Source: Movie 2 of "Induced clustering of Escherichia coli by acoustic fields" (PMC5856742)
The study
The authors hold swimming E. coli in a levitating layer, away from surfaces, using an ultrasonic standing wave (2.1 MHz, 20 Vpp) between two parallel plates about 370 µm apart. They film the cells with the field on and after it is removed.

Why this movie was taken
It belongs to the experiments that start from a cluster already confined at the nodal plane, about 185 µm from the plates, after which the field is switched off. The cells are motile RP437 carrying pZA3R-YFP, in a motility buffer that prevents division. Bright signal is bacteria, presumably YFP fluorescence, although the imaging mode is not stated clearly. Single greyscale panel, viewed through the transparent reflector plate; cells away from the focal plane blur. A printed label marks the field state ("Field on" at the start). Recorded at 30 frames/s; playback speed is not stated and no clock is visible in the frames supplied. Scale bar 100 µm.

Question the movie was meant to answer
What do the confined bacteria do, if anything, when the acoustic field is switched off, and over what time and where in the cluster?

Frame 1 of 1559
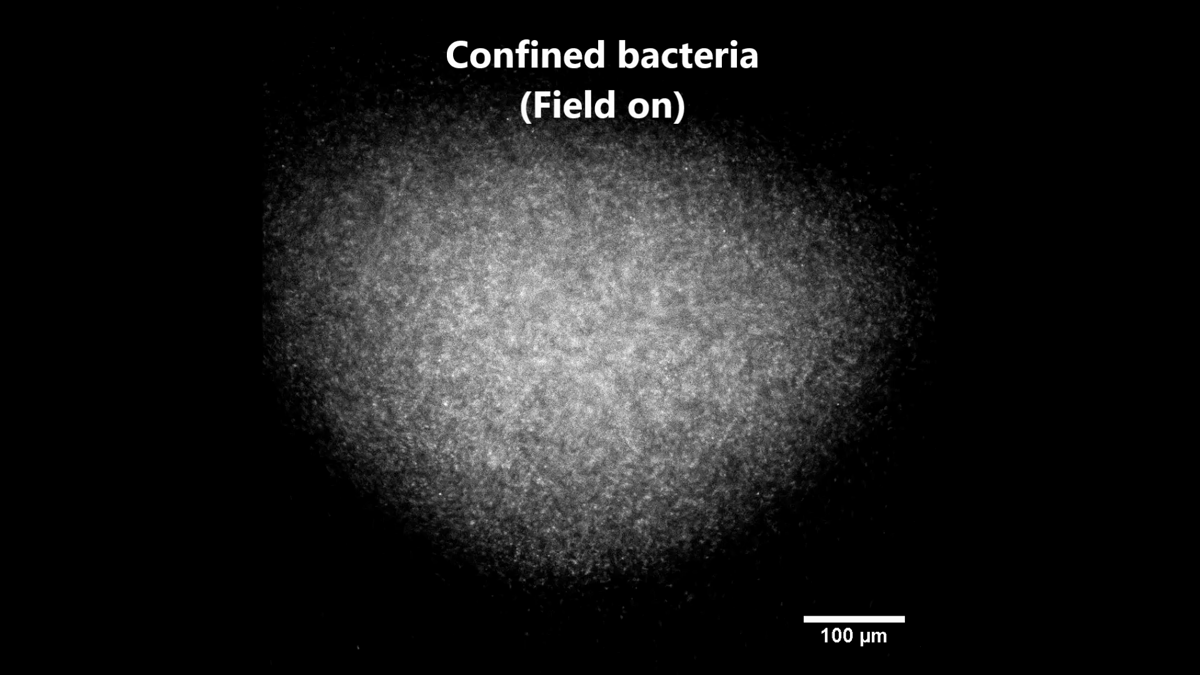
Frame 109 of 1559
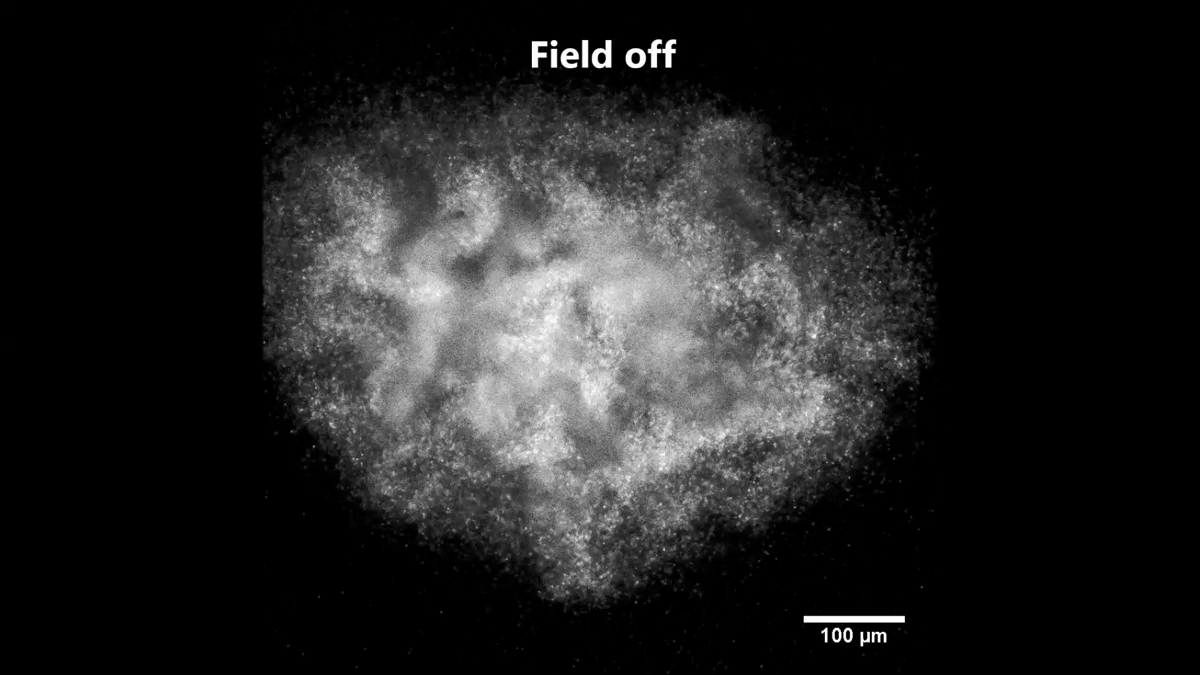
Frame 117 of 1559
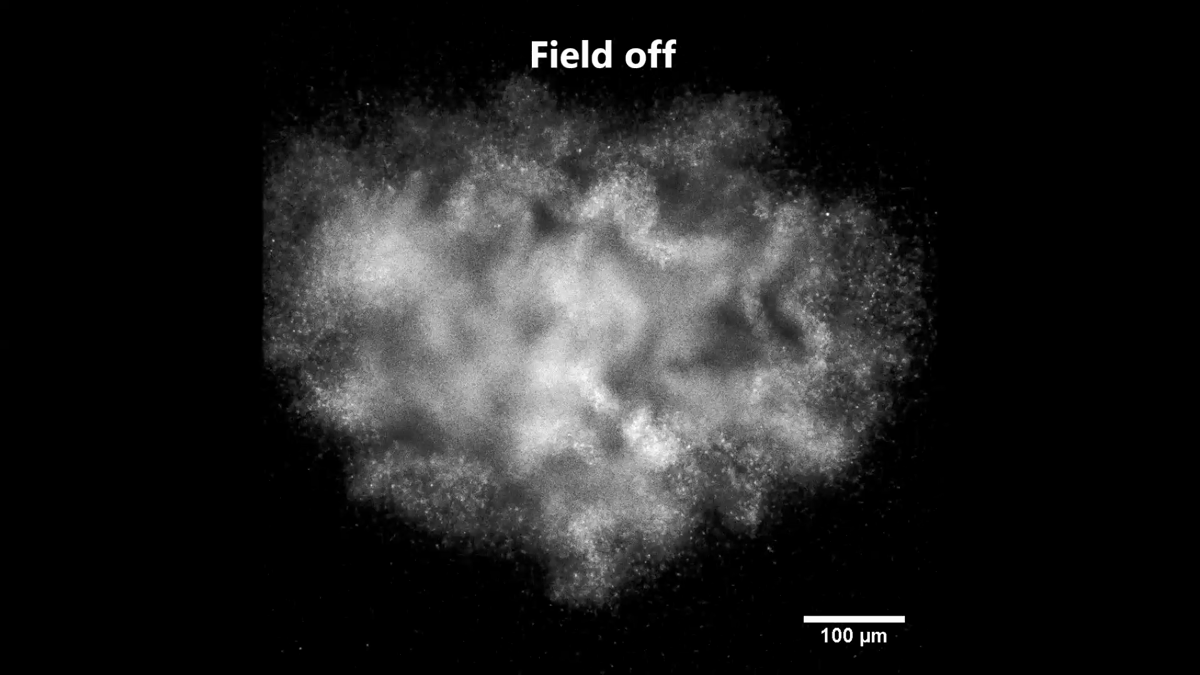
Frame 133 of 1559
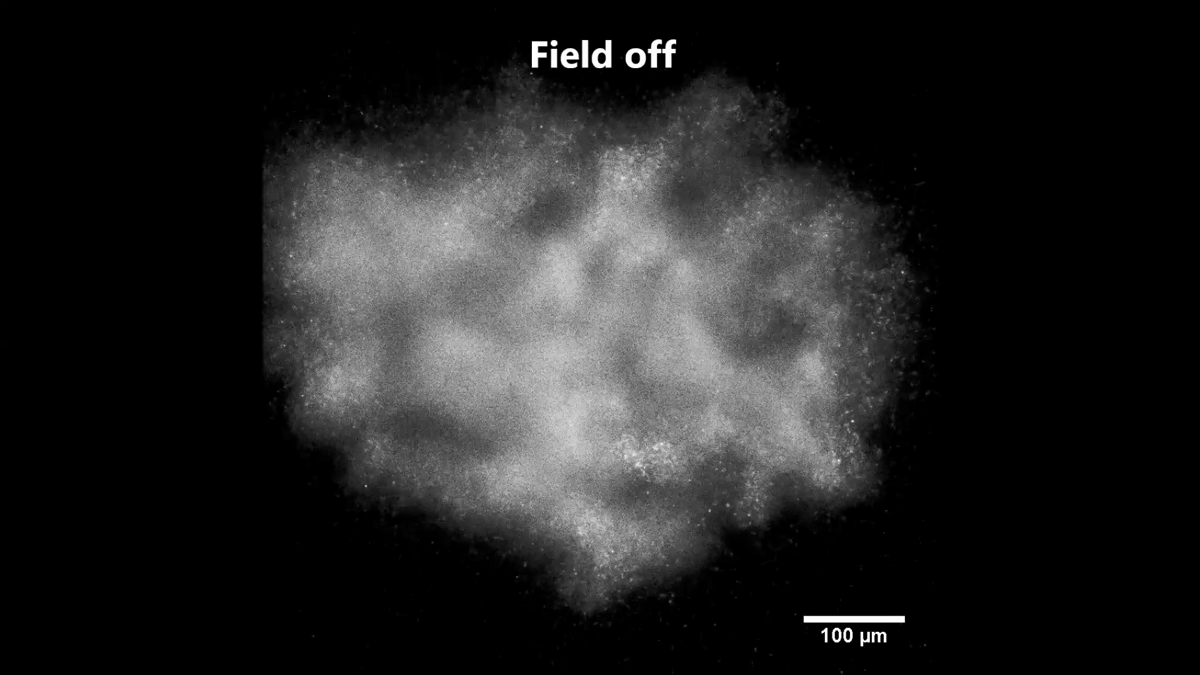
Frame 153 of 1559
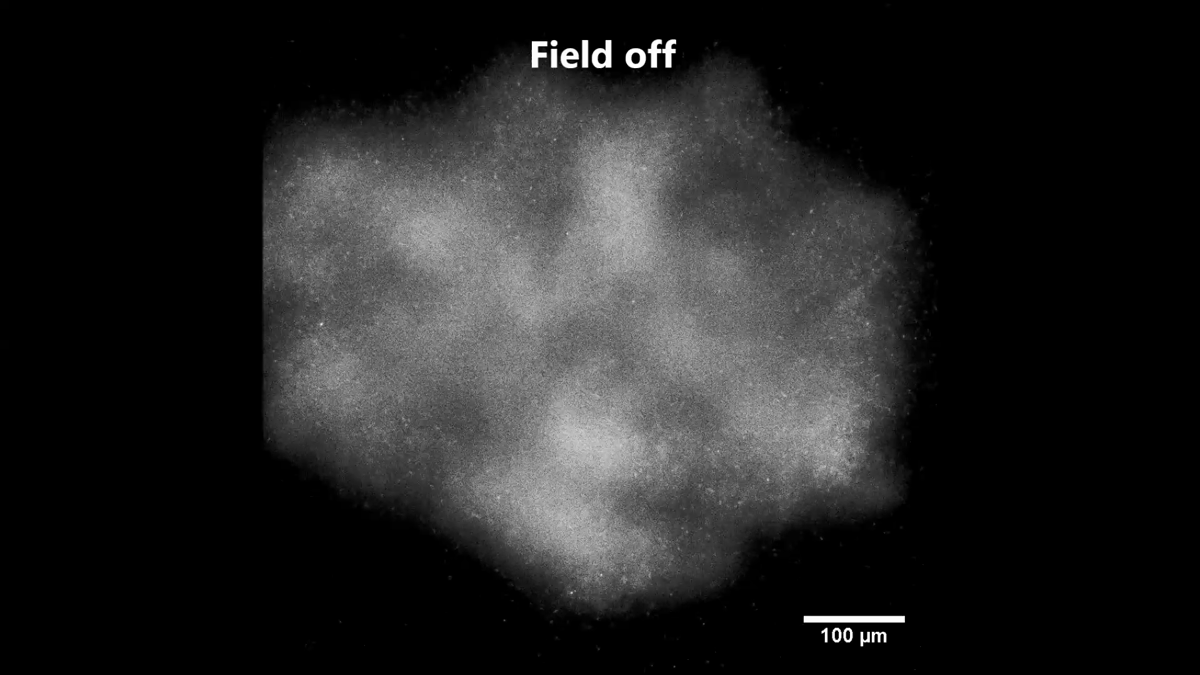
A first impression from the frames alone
The trapped layer shows no visible density pattern although the same cells pattern within a fraction of a second of release. Seen: frames 1, 45 and 89 keep a smooth graded density, while the notes record fine texture renewed in about 0.1 s; frame 109 is strongly patterned. If crowding and swimming alone drive the instability, the trapped dense layer might be expected to show it too. Inference: the field may suppress specifically the out-of-plane mode by flattening the sheet, making the acoustic force a switch for three-dimensional active instability. Alternatively, in-plane eddies already exist but move cells without density contrast.

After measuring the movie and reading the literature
Trapped bacterial sheet looks smooth but moves fast
In one recording, a sheet of swimming E. coli held flat by ultrasound looks smooth although its density ripples already change several times faster than single swimming explains, and within about a tenth of a second of the sound going off it breaks into bright and dark bands.

What cannot be tested comes first. There is no side view, voltage series, passive tracer or non-motile control, and flow in Movie 2 before release cannot be mapped: velocimetry on every third frame barely beats its null. So 'equally strong vortices' is neither shown nor excluded, and any cause is inference.

Seen: the levitated sheet is smooth at large scale and bands almost at once on release. Contrast of features about 100 µm wide is 0.016-0.019 with field on, 0.039 in the first kept 'Field off' frame and 0.082 about 0.5 s later. This strong banding occurs in 1 of 3 release movies. Movie 3 shows a weak, transient version (0.021 to 0.046). Movie 4, with aged cells, shows no burst, only a slow rise to 0.031 over about 6 s.

Also seen: the smooth sheet is not still. I measured how fast density ripples of known wavelength lose memory, using two lags so that camera noise cancels. At 42-60 µm, Movie 2 with field on gives 45-94 µm/s per axis in 12 usable of 16 windows. Late in the same movie, when cells only swim, it gives 10-30 in 48 of 48, with the same grid and frame number. Movies 1 and 3 show a smaller excess (38 versus 22 and 27). So the picture of a quiet sheet released into motion is probably wrong for Movie 2, and the first reader's alternative, motion without contrast, is favoured.

At release, bright places become the less sharp ones (correlation near zero in 3 field-on frames, -0.24 to -0.54 in 7 of 7 after). I infer that parts of the sheet leave the focal plane once the flattening force goes. Against a tidy story, mean sharpness rises briefly before it halves, no clear alignment precedes release, and speed does not follow brightness consistently.

Field-driven flow remains a serious rival. In Movies 1 and 3 most field-on flow is steady and in Movie 3 it dies over seconds after release; Movie 2 shows no steady flow above noise, and Movie 4 hardly moves under the field, in another session.

The source's Fig. 4A already shows the smooth-to-banded change at 0.33 s, and its text names swarming-like motion and collective behaviour under confinement. All five figures were opened. Explosive release of trapped swimmers is known (PMC5883006; PMC4792924). What is left is the before/after measurement: a modest new case of a known kind.

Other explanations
1. Strong form of the first reading, a quiescent sheet whose instability the field suppresses: about 10%; the field-on sheet is not quiescent. Weaker form, only the out-of-plane mode is suppressed: open, close to the best reading, needs a side view and a voltage series.
2. Acoustic streaming or other field-driven flow: about 30% as main driver in Movie 2, more likely in Movies 1 and 3. For: Movie 3 field-on flow is mostly steady (time-mean 27 of 32 µm/s rms) and falls to 17 then 9 after release; Movie 1 24 of 28. Against: in Movie 2 no steady flow above noise (31 versus floor 26, weak peaks), and Movie 4 field-on cells move at 6 µm/s rms; but that is another session and place.
3. Swim-pressure explosion as in PMC5883006: about 20%. For: the authors attribute the different spreading to concentration. Against: bands fill the interior at once.
4. Passive blur or sedimentation only: about 5% for Movie 2. Movie 4 shows what that looks like: coarse contrast rises 2.6-fold over about 6 s, not 4-fold in 0.5 s.
5. Editing or playback: about 5%. Late swimming speed is right at 30 frames/s (16 µm/s per axis) and Fig. 4A '0.33 s' resembles frames 109-112; a different speed for the field-on segment alone is not excluded.

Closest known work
Nearest: PMC5856742 (source, opened): same movie; Fig. 4A shows the transition and the text names collective motion under confinement. Left as new: the before/after numbers and the matched swimming-only comparison.
PMC5883006, Sokolov 2018 (passages read): dense bacterial droplet held by a spinning particle explodes on cessation, expands smoothly when less concentrated. Same: trap stabilises, release destabilises. Differs: hydrodynamic trap, edge fingers, no strong vertical modulation.
PMC4792924, Takatori 2016 (passages read): acoustic tweezer, Janus-particle crystal explodes on release. Differs: synthetic swimmers, radial wave, no bands.
PMC11481389, 2024 (passages read): bacterial turbulence from 2D to 3D by wall spacing. Differs: rigid walls, steady state.
PMC6877613, Colin 2019 (passages read): E. coli collective motion at high density; vortex size set by channel height, cell speed up to doubled. Differs: channels, no release. The 80-99 µm/s here exceeds that doubling, a reason for caution about a purely bacterial origin.

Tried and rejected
Velocimetry of Movie 2 field-on: barely above null (about 0.23 versus 0.21; a check: 0.44 versus 0.39); it works in Movies 1 and 3 (neighbour correlation 0.37-0.41 on; 0.33 and 0.16 after release in Movie 3).
Structure-tensor alignment: near the scrambled null field-on; 0.093 versus 0.071 at frame 103 only.
Single-lag speeds inflate with noise at long wavelength; replaced. Two-lag speeds also drift up at 60-90 µm in slow controls (24-39 off), so 42-60 µm is the range relied on.
Sampling control, Movie 3: 0.133 s spacing keeps the speeds, 0.2 s spacing makes short-wavelength values fall to 12-17; coarse sampling biases low, not high.
'Core faster than edge' and 'Movie 2 contradicts jammed core', in my first draft, withdrawn (Fig. 3 concerns clustering).
Full-rate main movie unavailable; first contrast script returned nothing.

